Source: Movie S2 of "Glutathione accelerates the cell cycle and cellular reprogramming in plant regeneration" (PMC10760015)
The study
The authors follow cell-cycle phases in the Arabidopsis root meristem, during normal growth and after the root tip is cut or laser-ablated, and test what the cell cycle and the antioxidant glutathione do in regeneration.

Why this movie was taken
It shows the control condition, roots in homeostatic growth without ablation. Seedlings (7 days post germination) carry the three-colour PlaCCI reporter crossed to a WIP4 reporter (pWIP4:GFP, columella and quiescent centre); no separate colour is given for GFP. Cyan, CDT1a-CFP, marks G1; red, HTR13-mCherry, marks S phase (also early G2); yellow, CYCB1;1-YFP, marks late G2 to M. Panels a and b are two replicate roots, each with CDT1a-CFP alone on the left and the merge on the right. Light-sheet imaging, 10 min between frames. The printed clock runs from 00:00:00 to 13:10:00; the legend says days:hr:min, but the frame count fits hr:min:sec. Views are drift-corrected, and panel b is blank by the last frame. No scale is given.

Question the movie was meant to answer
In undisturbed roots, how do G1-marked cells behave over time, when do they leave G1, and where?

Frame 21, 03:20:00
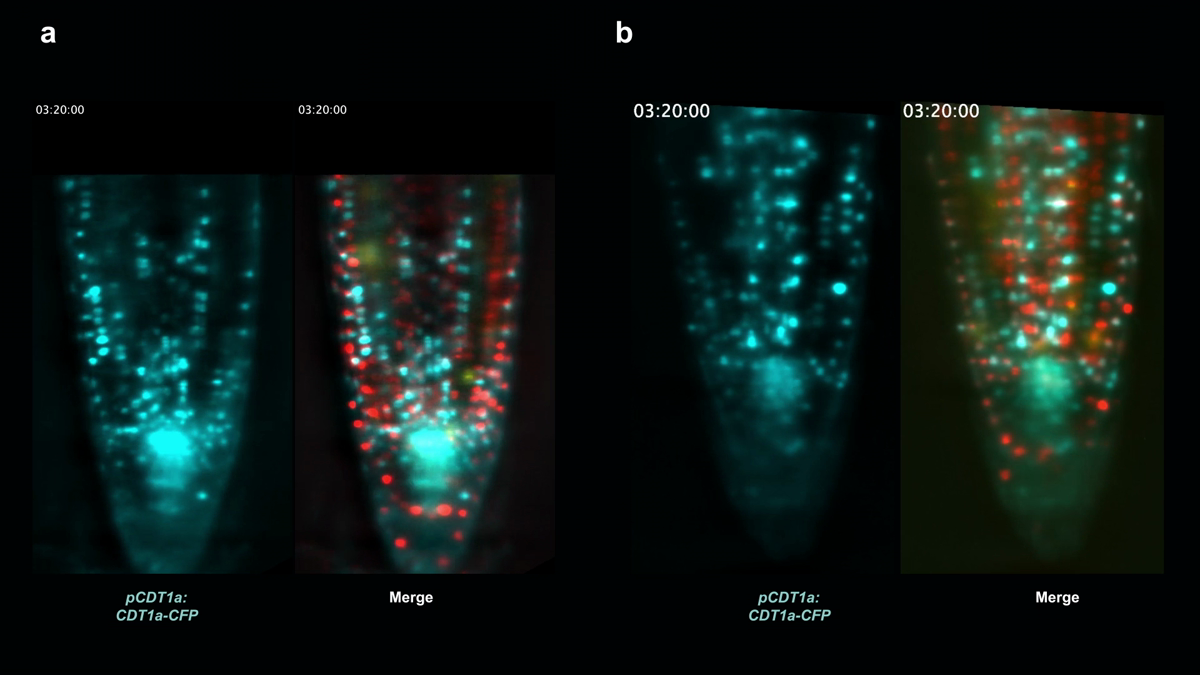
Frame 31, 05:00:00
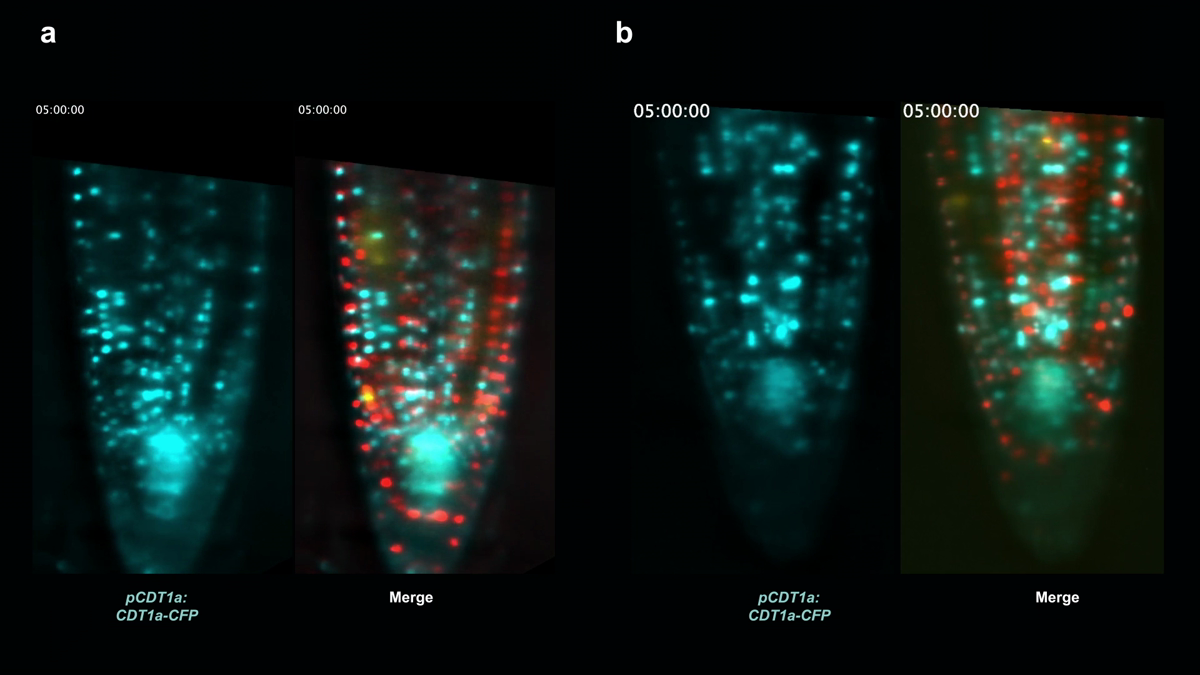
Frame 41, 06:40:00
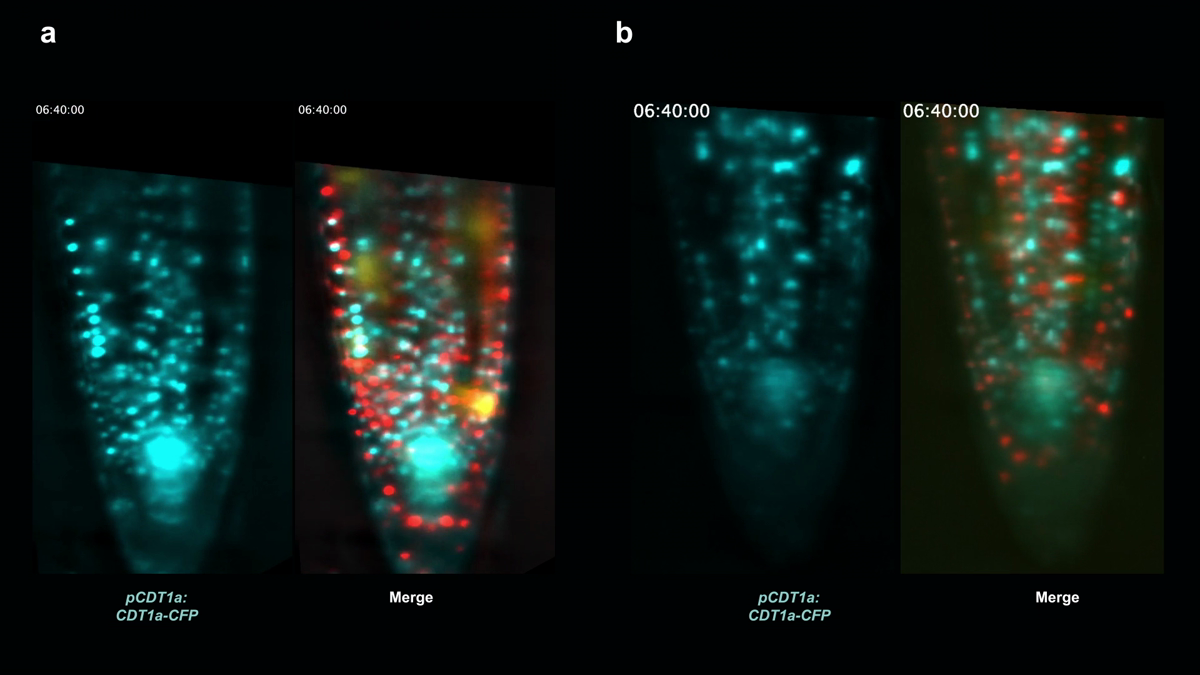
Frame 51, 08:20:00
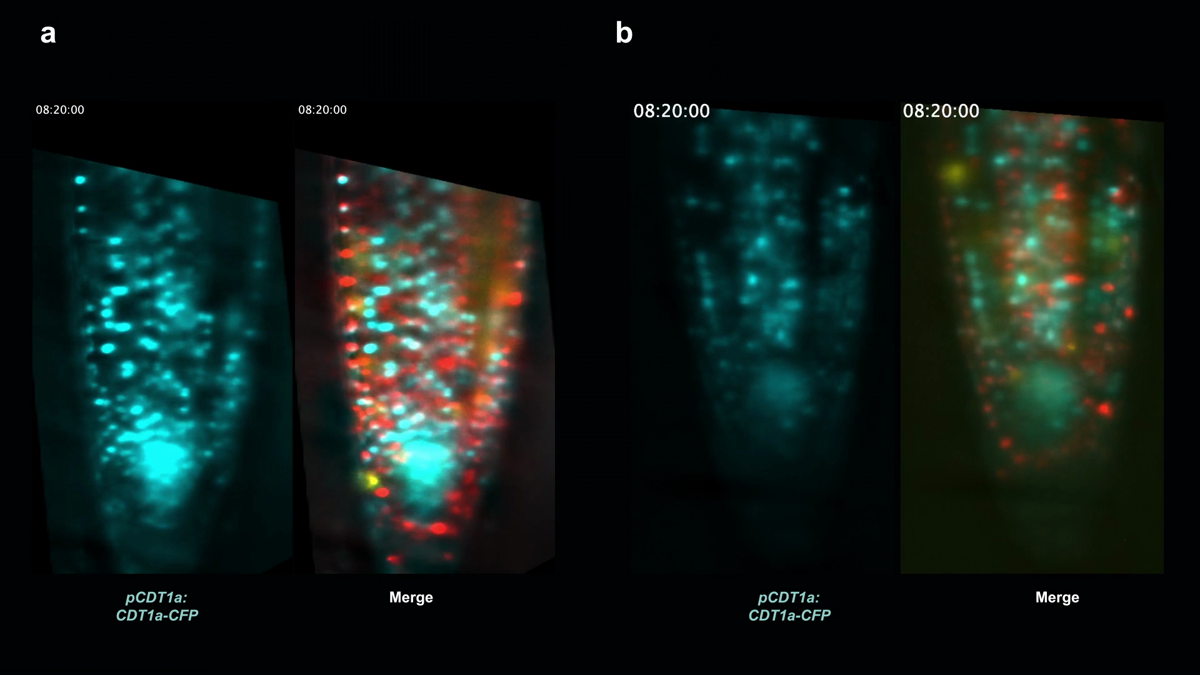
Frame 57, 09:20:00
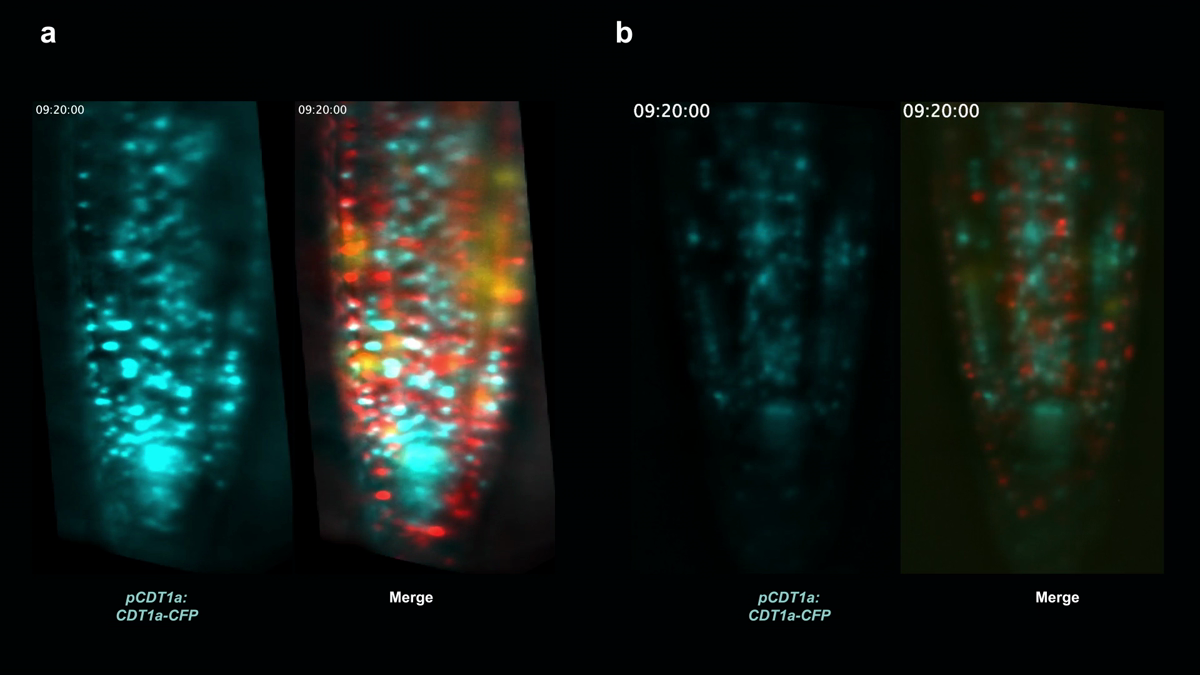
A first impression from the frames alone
Gap of about 40 min to one hour between CDT1a loss and visible HTR13, then a slow HTR13 rise. Seen: CDT1a stays bright for at least 250 min, shrinks from 04:10 and is gone by 04:30. HTR13 appears faintly at that position from about 05:10 and keeps rising to about 08:10. Known: CDT1a is degraded around S onset and HTR13 (H3.1) is incorporated during replication, so the PlaCCI markers are expected to abut or overlap. Inference: there may be a marker-dark window, either early S before enough histone has accumulated or a licensed state that has lost CDT1a but not started bulk replication. If common, reporter-based G1 lengths would depend on which edge is scored.

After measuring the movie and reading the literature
Delayed red marker after G1 marker loss
In one root cell nucleus the G1 colour vanished within about 30 minutes, the faint red S-phase colour did not increase for another 40 to 70 minutes, and it then rose over about two hours; the likeliest but untested reason is that the red tag takes time to build up.

What could not be tested comes first. Nothing here marks replication itself, the view is flat, and the display is clipped, so the cause of the delay is inferred. The timing claim covers one nucleus.

In the PlaCCI reporter a nucleus is cyan in G1 (CDT1a) and red in S phase (HTR13, a replication-coupled histone H3.1). One large flank nucleus in undisturbed root b stays bright cyan for four hours, then falls from 211 to 9 units between 04:00 and 04:30. Its red does not increase across that loss. It first exceeds baseline by three standard deviations at 05:10, slips back at 05:30, rises continuously from 05:40, and reaches about 160 by 07:30. The delay is therefore 40 to 70 minutes. It is not a strictly dark window: faint red, about 12 units, remains above empty neighbouring tissue. The red nucleus lies within about a pixel of the former cyan one, and two neighbouring red nuclei later fade while it brightens, so a global gain change does not explain the rise.

Whether this is common cannot be told. Searches of both control roots gave no second clean case, and some nuclei were already red when cyan disappeared. Of three candidates measured in the regeneration movie, one suggested a 40-minute gap and two did not; all had positional offsets. One root b nucleus may show the opposite order, red rising beside persisting cyan, if it is a single cell. The paper's Fig. 3D pictures regenerating cells that are cyan at 08:00, colourless at 08:50 and 09:30, and faintly red at 10:40, without comment in the passages read.

The likeliest reading is ordinary: degradation removes cyan quickly, whereas red must be made, mature and accumulate. A delay term improves the fit and moves the inferred start of synthesis to about 05:00. But the fit cannot identify the delay, never reaches the time of cyan loss, and yeast mCherry matures in only 17 ± 10 minutes. Variable gaps would also argue against a fixed lag, if those candidates are genuine. Animal PIP-FUCCI, the nearest published case I opened, shows Cdt1 loss at S onset with a lagging mCherry partner. So early S below detection is favoured, and a licensed but non-replicating state is neither supported nor excluded.

The practical point is limited: scoring S entry at visible HTR13 would have lengthened this one cell's G1 by about an hour. The authors scored CDT1a loss, the sharper edge here. Crossing PlaCCI to the Arabidopsis PCNA line that resolves early S would decide the cause.

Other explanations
1. True biological interval, CDT1a gone but bulk replication not begun (about 0.12). For: modelled onset never reaches 04:20-04:30; variable gaps in candidates. Against: no independent replication marker; in an animal PIP reporter Cdt1 loss marks S onset (transfer to plant CDT1a is inference).
2. HTR13 already present at low level, with the early rise below detection (about 0.13, raised). For: net red about 12 in the dark frames is above empty spots; the paper segments nuclei, including G1 nuclei, on the HTR13 channel, implying some red in G1; while CFP is bright, red is distorted by clipping and chroma compression (ring artefact). Against: red does not rise across the CFP loss. This shades into the best explanation.
3. A different nucleus moved into focus (about 0.06). Against: centroids agree within about 1 px. Depth cannot be tested.
4. CFP lost by bleaching or focus (about 0.04). Against: loss is sudden and local while neighbouring CFP nuclei persist. The haze in frames 30-33 shows that optical conditions did change during the gap.

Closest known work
PMC11564245 (opened, passages; nearest): PIP-FUCCI in endothelial cells. Same: Cdt1 fragment loss taken as exact S start, mCherry-Geminin lag through signal accumulation, some unlabelled cells at G1/S. Differs: animal cells, Geminin rather than H3.1, no 40-70 min figure in the passages read.
PMC10760015 (source; passages, Figs 3 and 6 opened): same reporter; Fig. 3D pictures the interval, unmeasured and undiscussed.
PMC4945867 (opened, passages): Arabidopsis PCNA-GFP; early S about 60 min, late S about 80 min. It offers the test; it has no CDT1a.
PMC5802385 (opened, passages): mCherry maturation 17 +/- 10 min in yeast.
PMC13705591 (opened, passages): avian FUCCI; double-negative cells excluded from counts.
What is left as new: a timed lag for one PlaCCI nucleus. The original PlaCCI paper and the G1-gradient paper were not returned by my searches, so they may already state it.

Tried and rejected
Root b, abrupt CFP loss: 54 hits, 40 printed; only the reported nucleus gave a clean low-then-high red trace. Against a general rule: some were already red through the loss (e.g. 850,201), and several lost CFP with no clear red rise in the printed window (e.g. 701,179; 850,150). I did not view these one by one, so defocus, drift or no S entry are not separated.
Root b, red onset: 10 hits, target on top (positive control); 5 viewed. Root a: 103 hits, 20 printed, 6 viewed; confounded by growth, frame jumps and overlap.
Nucleus (853,202): red rises over hours beside bright CFP, the opposite order. Centroids are 3-5 px apart early but 1-3 px later, so one overlapping cell or two cells; unresolved and potentially contrary.
S3: first run gave no output. Rerun: 172 hits in four panels, 16 printed, 14 viewed, some of them label text or ablation glare; 3 measured: 1 weak gap, 2 near-abutting or already red.
Dropped from my first version: that no marker was above background; that the 05:30 dip was only mis-centring; any claim beyond this one nucleus.

